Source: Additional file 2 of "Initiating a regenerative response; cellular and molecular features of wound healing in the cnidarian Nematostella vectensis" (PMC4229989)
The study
The authors injure juvenile polyps of the sea anemone Nematostella vectensis, by puncture or by cutting them in two, and study the cell behaviour, signalling and gene expression that follow.

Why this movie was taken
It is part of the basic description of puncture wounds in live animals. A glass needle is passed through both tissue layers (ectoderm and endoderm) in the aboral part of the body, between the base of the mesenteries (internal endodermal structures) and the aboral tip, leaving a wound on each side. No drug treatment is mentioned for this movie. The whole animal is stained with acridine orange (green), a general counterstain used to make structures visible, not a wound-specific reporter. Single view, laser scanning confocal, 488 nm excitation at 10% power. Animals were held by gentle suction from one or two small capillaries under a sealed cover slip. One image every 15 s during the first hour after injury; the movie opens with a title card. No scale is given.

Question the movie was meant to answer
How do the body and its internal tissues behave around a puncture wound during the first hour?

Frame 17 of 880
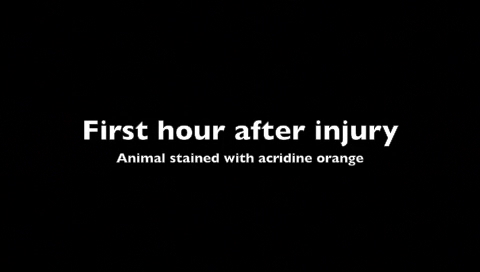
The juvenile Nematostella polyp is a hollow, water-filled tube built from two epithelia, an outer ectoderm and an inner endoderm, with a thin layer of extracellular matrix, the mesoglea, between them. The mesenteries, endodermal folds carrying muscle and digestive tissue, hang into the gastric cavity and end short of the aboral tip. Epitheliomuscular cells in the body wall and mesenteries contract against the enclosed fluid, so this hydrostatic skeleton sets the polyp's shape, and a nerve net coordinates its movements.

A needle passed through both layers aborally opens that cavity on two sides. The polyp must then limit fluid loss and bring the wound edges together, and it could do so by muscular contraction, by moving internal tissue against the holes, or by epithelial cells spreading or pulling on the margin. The first hour should show which large-scale movements occur. Acridine orange, which binds nucleic acids and also collects in acidic compartments, outlines tissue here; brightness alone will not report wound signalling or cell death.

The polyp's state cannot be judged yet, because this frame is only a title card announcing the first hour after injury; no tissue or wound is visible.

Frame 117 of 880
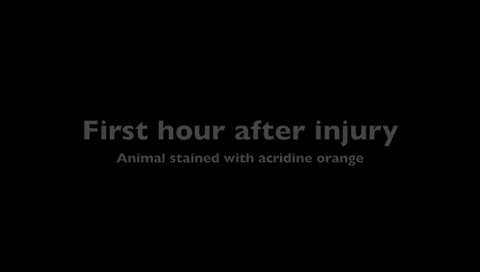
The polyp is still out of view, so this interval says nothing about its wound response: the title card is only fading, and no ectoderm, endoderm, mesentery or puncture site has appeared. These opening frames are not part of the 15-second recording and should not be counted as time after injury.

When the tissue appears, the wound may already be some minutes old, since the animal probably had to be punctured, held by the capillaries and sealed under a cover slip first. Muscle contraction acts within seconds, so the polyp's very first reaction to the needle could be missed, and the first tissue frame should be read as an early wounded state rather than an uninjured baseline. Slower processes, such as sustained contraction, shifts of the mesenteries or epithelial closure over minutes, should still be open to view.

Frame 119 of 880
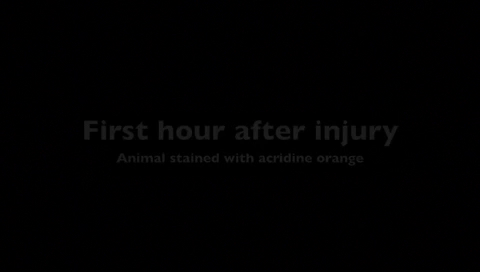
The polyp has still not come into view, so this interval adds nothing about how its body wall or mesenteries respond to the puncture: the title card is nearly gone, and even with the signal raised no acridine orange-stained tissue shows behind it. The darkness belongs to the title's fade and says nothing about the animal's staining, health or position.

When the polyp appears, the features to establish first are how contracted the aboral body wall is, where the mesenteries end relative to the two puncture sites, and whether the gastric cavity is still inflated. A collapsed cavity would suggest fluid lost through the holes or expelled by contraction, whereas an open one would suggest that the wounds are already partly sealed or leak only slowly. Those starting conditions will be needed to tell a true wound response from the polyp's ordinary contractions or the pull of the holding capillaries.

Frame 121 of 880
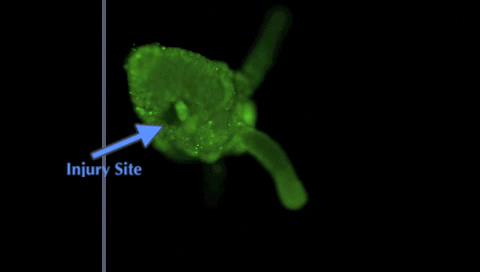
The wounded polyp appears with its puncture still open: beside the marked site, the stained body wall is interrupted by a dark gap. A compact, brightly stained lobe stands at the edge of the gap, with a second lobe next to it on the oral side. These are probably endoderm or mesentery tips pushed or drawn toward the hole, though a torn flap of body wall would look similar. Whether they plug the wound depends on whether they stay there.

The body column is short and broad for a polyp, which suggests that its longitudinal muscles are contracted, perhaps with fluid lost through the wounds. Yet at least two tentacles remain extended from the oral end, so the animal is not fully withdrawn and some fluid pressure probably persists there. Gastric cavity inflation cannot be judged from this one view. Scattered bright puncta may be acidic compartments or condensed nuclei, and do not by themselves indicate dying cells. This is the starting state for later comparison.

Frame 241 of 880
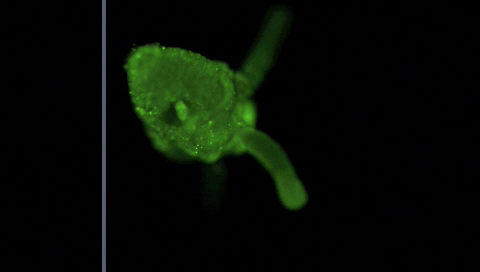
The polyp shows no wound response over this interval: the gap, the lobe at its edge, the body outline and the tentacles all hold the same positions. Even the fine puncta match, which is unlikely in a living, muscular animal sampled every 15 s, so this is probably one image held on screen for the label. It should not be read as muscular quiescence or as a stalled wound.

With the label gone, the body wall can be followed past the puncture to the animal's edge. The gap is therefore enclosed by tissue, as expected for a needle hole through the face of the column rather than a tear at its margin. Such a hole could be narrowed by contraction of the surrounding wall or filled from inside by endoderm or mesentery. The lobe covers only part of it, so the wound still looks open at this starting point.

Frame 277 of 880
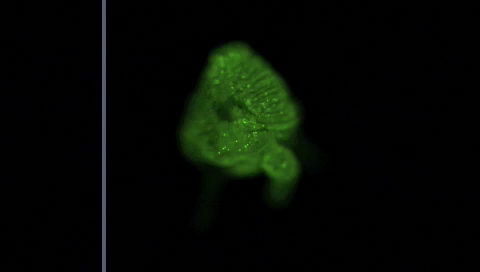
The polyp is strongly contractile, and its wound is still open and shedding loose material. Over about three minutes the column swings slowly sideways with its aboral end leading, then returns abruptly to a short, upright cone within one 15-s image. While it lies sideways, with the wound in a notch on one flank, a thin, ragged, stained wisp trails out beyond the wound. This is probably torn tissue or cells carried out through the hole, though flow itself is not visible.

The body wall buckles into closely spaced folds running across the oral-aboral axis, as expected when longitudinal muscles shorten the column faster than the epithelia and mesoglea can take up the slack. The folds come and go as the animal rolls, partly because the optical plane alternates between the surface and deeper tissue. The near tentacle ends as a short, rounded stub, through retraction, bending toward the viewer, or both.

The lobe beside the puncture disappears early and does not hold as a plug; tissue shows again at the gap only intermittently. The gap varies in shape and apparent size without steady narrowing, so the contractions distort the wound but have not visibly sealed it. Handling or the capillaries could also provoke such movements.

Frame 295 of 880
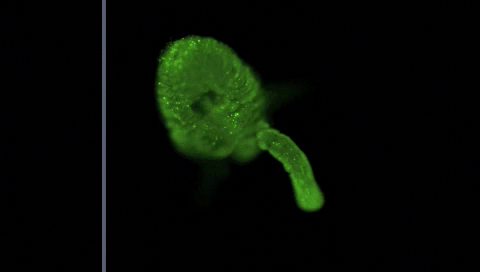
The polyp keeps changing posture, and tissue now stays within the wound. A tongue continuous with the oral margin splits the gap into two dark recesses, then stands out as a distinct projection that persists as the animal rolls and bends. Its oral origin fits a mesentery tip or endoderm pushed toward the hole from inside by muscle and fluid pressure, though an inward-folded flap of wall remains possible. It is a better candidate for a plug than the earlier lobe, but dark space remains around it, and the smaller opening at the end may only be foreshortened by the tilt.

The aboral end goes from conical to broadly rounded, through relaxation and fluid shifting aborally, tilting toward the viewer, or both, while the folds become less prominent there. The near tentacle, bent out of focus midway, comes into view long and curved, so its earlier stub was probably mostly bending rather than full retraction.

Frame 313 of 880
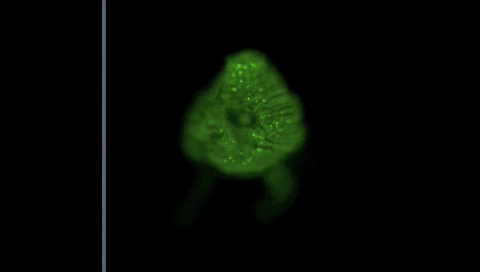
The wounded polyp contracts and swings into new postures within a few 15-s images, and no stable plug holds in the wound. The tongue of tissue disappears, leaving a largely dark opening, then a small rounded knob appears within it, ringed by dark space. This weakens my earlier reading of the tongue as a plug: endoderm or mesentery tips probably slide in and out of the hole as muscle and fluid pressure shift, though a changed focal plane could also hide them.

In between, the plane cuts deeper and the body wall surrounds a broad dim interior, which fits a gastric cavity that is still filled, as do the extended tentacles. The longitudinal muscles then seem to shorten the column, since crowded transverse folds return and run toward the wound. They could hint at puckering around it, but general shortening explains them equally well. The aboral end is conical again, through circular contraction or a more side-on view. Lasting closure is not evident.

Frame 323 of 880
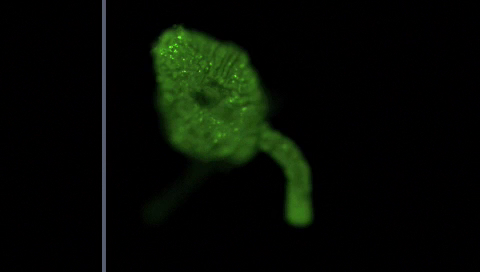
The wounded polyp now has more tissue across its puncture than in the previous note. The rounded knob stays in the opening as the animal moves, then appears as a band reaching toward both the oral and aboral margins. As the body turns, the tissue fills much of the space between, leaving a dark recess on one side and a narrow slit on the other. This partly revises my view that nothing holds in the wound. Endoderm or mesentery tissue is probably being pressed against the hole from inside, but tilt and focus could exaggerate the filling, and contact is not yet a seal.

Meanwhile the column becomes longer and narrower as it swings, which suggests circular contraction against retained fluid, though a more side-on view would contribute. A long, extended tentacle comes into focus, consistent with persisting pressure. Folds remain on one flank and turn with the body, so their alignment toward the wound does not by itself show puckering.

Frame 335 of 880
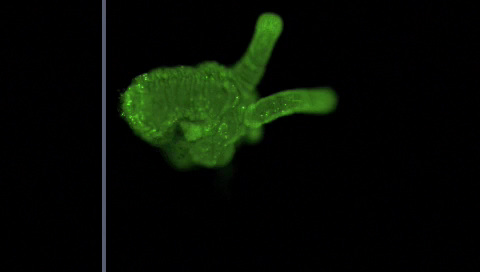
The polyp's puncture opens up again around the tissue inside it, so the near filling in my previous note was temporary. As the body rolls and the aboral wall drops out of focus, a broad, ragged dark opening appears. A rounded knob then stands in the hole with a dark space on its aboral side, and later shows as an angular lobe joined to the oral margin. Its repeated return from that side supports a mesentery tip or endoderm that stays attached and is pushed into the hole by muscle and fluid pressure. It probably obstructs the wound without sealing it, although an infolded flap of wall remains possible.

The column goes from short and rounded to elongated and bent, with the wound in a notch along one flank. Uneven longitudinal contraction could fold the wall there, but the turn also brings the wound into profile. Both visible tentacles remain extended, and one shows a dim lumen between brighter walls, consistent with retained fluid pressure despite the open puncture.

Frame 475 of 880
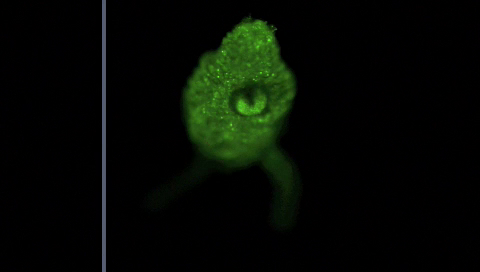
The polyp keeps its mesentery in the open puncture through this stretch and pushes it further out. The authors' label names the tissue, which settles the main doubt in my earlier notes: this projection is internal mesentery, not an infolded flap of body wall. It stays at the oral side of the hole through about two minutes of bending. Once the wound turns face-on it is a bright, rounded mass filling most of the opening, cut by a slit that then opens to leave a two-lobed, U-shaped edge. A dark space, widest aborally, still separates it from the rim, so it obstructs the opening without visibly sealing to it. The two lobes could be one folded mesentery edge or two neighbouring tips. Since mesenteries normally end oral to this site, muscle contraction and outflow through the hole probably carried it there.

The column comes face-on by the same abrupt return, from lying sideways to an upright cone within one 15-s image, that it made twice before. The three returns are each about three minutes apart, which suggests a repeating contraction cycle rather than random struggling. The aboral end is then a narrow cone on a broad column, probably through local circular contraction, though tilt could contribute. After that the image is held for the label, so the stillness is not muscular rest.

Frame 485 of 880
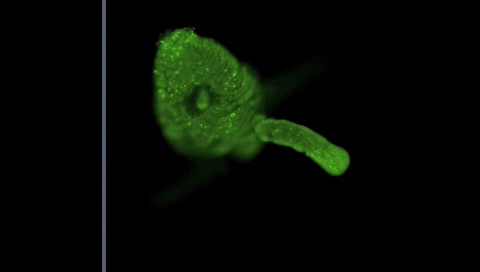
The mesentery stays in the puncture but does not hold one position. Once the held image ends, its bright two-lobed mass gives way within one or a few 15-s images to a narrower, dimmer single lobe, with dark space to either side. It has probably slipped partly back into the gastric cavity as pressure or muscle tension changed, although a turn to edge-on or a shift of focus would look similar. The lobe then becomes more distinct while the gap around it changes from ragged to more compact. This looks like a wound rim being deformed by body-wall contraction, since no attachment between mesentery and rim is visible.

The column bends as it swings, and close-set transverse folds crowd one flank while the opposite flank stays smooth, so the longitudinal muscles are probably shortening that side more. The sharp aboral shoulder softens, suggesting that the local circular contraction has eased. A tentacle now in focus is long, with a dim lumen, consistent with retained fluid despite the unsealed hole.

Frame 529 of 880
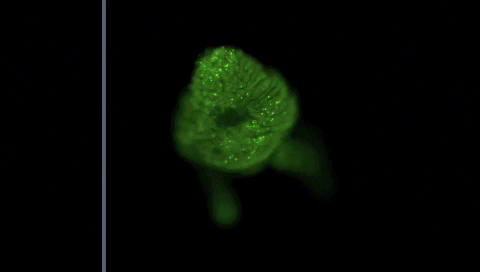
The polyp pushes its mesentery further into the puncture and then loses it from the opening. The single lobe first becomes brighter and sharper, standing out as a finger-like projection, then shrinks to a dim trace and leaves a dark hole. The body barely moves during this change, and the folds and puncta around the rim stay in view, so the mesentery has probably slid back into the gastric cavity rather than been hidden by a turn. This supports a mobile, unattached plug driven by muscle tension and fluid pressure.

The body wall then contracts and swings abruptly, first into a rounded form cut by a deeper plane, then into a short, broad column with a conical aboral end. The hole flattens into an oval, and folds on one side converge on it, which hints at local puckering, although general shortening and tilt could produce the same pattern. No mesentery lobe is visible there now, and lasting closure is still not evident.

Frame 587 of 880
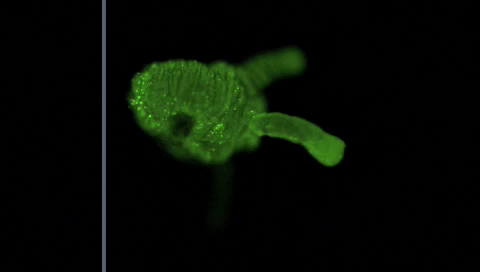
The polyp pushes its mesentery back into the puncture and loses it again, so its disappearance in my previous note was one turn of a repeating cycle. A dim knob appears in the empty hole, brightens on the oral side, then becomes a sharp, curved band along the oral and lateral rim. That curved shape fits a free mesentery edge sliding through the opening, with dark space still separating it from much of the rim. When the body swings sideways, the hole is empty, either because the mesentery slid inward or because the tilt hides it.

Meanwhile the aboral end alternates between a cone, a swollen bulb and a broad dome. Changing circular contraction probably moves fluid back and forth, and could drive the mesentery, although tilt contributes. The hole ends smaller and rounder, but it lies near the turned flank, so foreshortening could explain this. The transverse folds now crowd the flank away from the wound rather than converging on it, which weakens the hint of puckering.

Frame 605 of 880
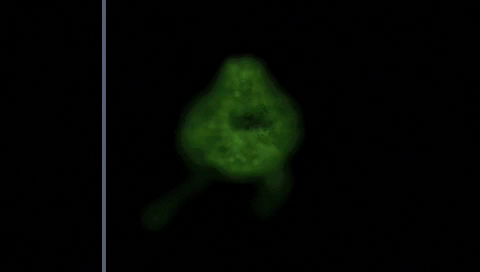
The polyp's mesentery stays out of the puncture through this stretch, and the hole remains open. As the body turns and brings the wound away from the flank, the opening is still dark, so the mesentery has probably withdrawn into the gastric cavity rather than being hidden by tilt. The hole is no smaller in these views, so its small, round look in my previous note was probably foreshortening or passing deformation, not closure.

The aboral dome tapers to a cone over several images, probably through local circular contraction plus tilt. The column then bends sharply, with the wound at the notch and transverse folds on the opposite flank, before swinging abruptly into a short, broad form with a narrow aboral end. There the hole becomes a wide slit across the oral-aboral axis, as longitudinal shortening would produce, though blur makes its edges uncertain. The near tentacle briefly becomes a stub, by retraction or bending toward the viewer, but the tentacles dimly visible at the end remain extended, consistent with some retained fluid pressure.

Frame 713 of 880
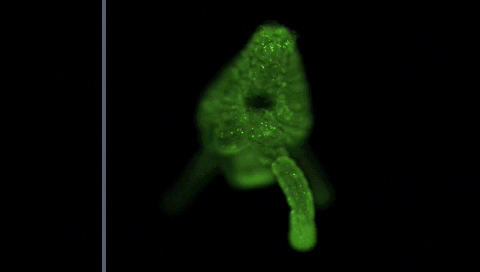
The polyp keeps bending and returning while the puncture stays open, and its mesentery probably returns only briefly over about nine minutes. The abrupt swings back to an upright cone recur, now at uneven intervals, and later the column no longer lies as far to the side. Instead it ends in a longer, upright posture, with the oral end visible between the tentacles. The aboral end switches between a narrow cone and a broad, swollen dome, then forms a narrow cap set between folded shoulders before tapering again. Alternating circular and longitudinal contraction, probably shifting fluid along the column, would do this, although tilt and focal plane contribute.

The hole is empty for most of the interval and deforms with the body, from slit to rounded opening and back. Late on, tissue reaches in from the oral margin, and when the shoulders stand out a strip splits the hole into two dark recesses, much as the earlier tongue did, probably a mesentery pressed in from the cavity. Soon that strip is gone, so it made no lasting seal.

The final hole is a compact oval, shorter across the column than the earlier slit but taller along it, with nearly the same dark area. It has changed shape, so it gives no evidence of closure. One tentacle, briefly short, is long again, consistent with retained fluid pressure.

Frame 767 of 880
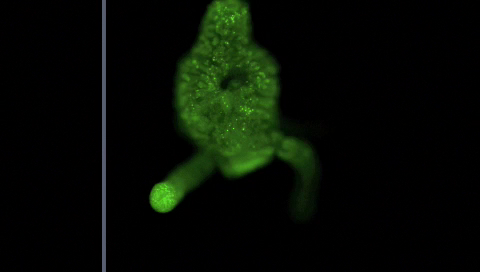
The polyp again brings tissue into its puncture, probably the mesentery, and the hole ends more obstructed than at the start of this stretch but not sealed. The dark oval first flattens to a slit as the column rounds up, then widens as tissue from the oral margin indents it into an arch. That tissue largely withdraws, leaving a dark opening for about a minute and a half, before returning. By the end it fills much of the hole and leaves a dark crescent to one side. It lies dimmer than the rim, so it probably sits just inside the wall.

Circular contraction probably squeezes the aboral end into a narrow neck while fluid keeps the mid-column broad, which could help press the mesentery outward. Folds on both flanks now point toward the wound, reviving the possibility of puckering, but longitudinal shortening produces similar folds and they shift with each posture. The tentacles swing in and out of focus but stay extended, so the polyp apparently still holds fluid pressure.

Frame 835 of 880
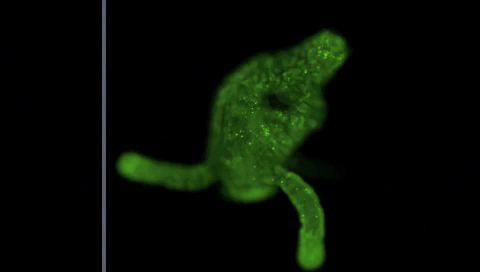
The polyp pushes its mesentery out prominently once more, then loses it from the puncture over about a minute. When the body shortens into a broad form crossed by transverse folds, a distinct, partly two-lobed mass stands in the hole with a dark crescent beside it. Longitudinal contraction probably raises cavity pressure and drives the mesentery outward. The coupling is loose, however: the mass is still full when the column has already stretched out, and only then shrinks toward the oral rim and disappears, probably sliding back inside, although a focus shift could contribute. When the column later shortens again, no lobe appears. Pressure cannot be the only control, since the mesentery earlier withdrew while the body barely moved.

After it goes, a few stained specks sit in the dark opening through many images, and others lie at the edge of the adjoining flank. They are probably shed cells or debris caught at the wound, but their source is not visible.

The column finally bends sharply, with one flank smooth and the other folded, as one-sided longitudinal contraction would produce. The hole is still dark and irregular, with no visible seal, and its changing outline gives no clear sign of progressive closure. Both tentacles remain long, so the polyp apparently retains enough fluid to move despite the wound.

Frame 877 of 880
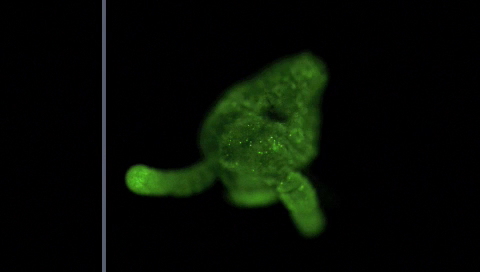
The polyp is still contracting around an open puncture at the end of the recording. The column alternates between a broad, folded form, probably through longitudinal muscle shortening, and extension, at one point into the longest posture seen so far. The aboral end passes through cone, swollen dome, knob and neck to dome and cone again, probably as circular contraction moves retained fluid, with tilt contributing. One tentacle briefly becomes short and curved, then reaches out again, so this was bending or partial retraction rather than lasting withdrawal.

The hole shrinks to a small dark recess when the aboral dome swells, then ends as a narrow oblique slit. No distinct mesentery lobe stands in it. The dark opening is about 40% smaller than in upright, empty views midway through the movie, but it was about this small in the first image too, and earlier narrowings reversed. Partial narrowing is possible; posture and focus are not excluded.

Over the recorded period, then, muscle reshapes the wound and the mesentery obstructs it intermittently, without visible sealing. Needle punctures in Nematostella are reported to close visibly after about four hours at 25 °C, and amputation wounds by six hours [PMC4691047], so slower epithelial closure could still follow.

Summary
The polyp is a two-layered tube whose muscles work against gastric fluid, setting body shape and moving internal tissue. The tissue part holds about 172 distinct images, or roughly 43 minutes at 15 s each; the delay after puncture is unknown. The wounded animal appears at frame 121, held to 243, with an open gap and a lobe beside it. The column then swings slowly sideways and returns abruptly to an upright cone (277, 313, 349), about every three minutes. A ragged wisp trails from the wound at 271-275. Tissue enters and leaves the hole repeatedly; the label from 355 identifies it as mesentery. It nearly fills the hole at 349, leaves at 499 while the body barely moves, returns by 557-581 and is gone again by 583. The hole then stays empty until about 689. The mesentery probably returns at 689-697, 733-745 and 767, and stands out at 785-799. The sideways swings lessen after about 670 and longer postures follow. At 877 a narrow slit remains, with no distinct plug.

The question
The movie partly answers the question. The body stays strongly contractile, and its shape changes stretch, flatten and narrow the wound (277, 335, 605, 845). The mesentery moves into the hole and retreats, so it obstructs intermittently rather than forming a stable plug (349, 499, 571, 793). No lasting closure is visible. The dark opening is about 40% smaller at 871-879 than in upright empty views at 533-545, but no smaller than at 121, so the change is not steady and may partly be posture or focus. Punctures are reported to close visibly only after about four hours [PMC4691047]. The movie cannot show whether these movements respond to injury, because it has no uninjured, held control; the authors' caption for hours 2 to 6 says peristalsis changes during healing and can resume after closure. Only one wound is followed, and the single view cannot resolve cell movements or separate withdrawal from every focus change.

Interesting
The abrupt returns begin regularly (277, 313, 349; also 529 to 565) and become uneven later. This could be altered peristalsis or pulling against the capillaries. I am confident of the early timing, but not of its cause. Intact polyps held the same way could test it.

The mesentery moves in and out repeatedly, once with little body movement (499), and stays out at 793 after the column has stretched. The column's longitudinal muscles lie in the mesenteries [PMC4088927], so the tissue that shortens the body could also move itself; local flow may contribute. Volumetric imaging with labelled muscle and tracer beads, with and without a muscle relaxant, could separate these.

Tentacles remain mostly long despite the open hole (335, 835), although loose stained material sits at the wound (275, 829). The cavity may leak slowly, or oral fluid may be partly isolated. Retained pressure is an inference. Dye in the cavity, with pressure measurements, could test it.

Folds at 335 and 601 lie on the flank opposite the wound notch, apparently outside the bend. This weakens my earlier suggestion that folds mark the more shortened side; they may reflect whole-column shortening, circular muscle or mesogleal stiffness. Confidence is low because tilt matters. Three-dimensional strain and muscle calcium imaging could test this.

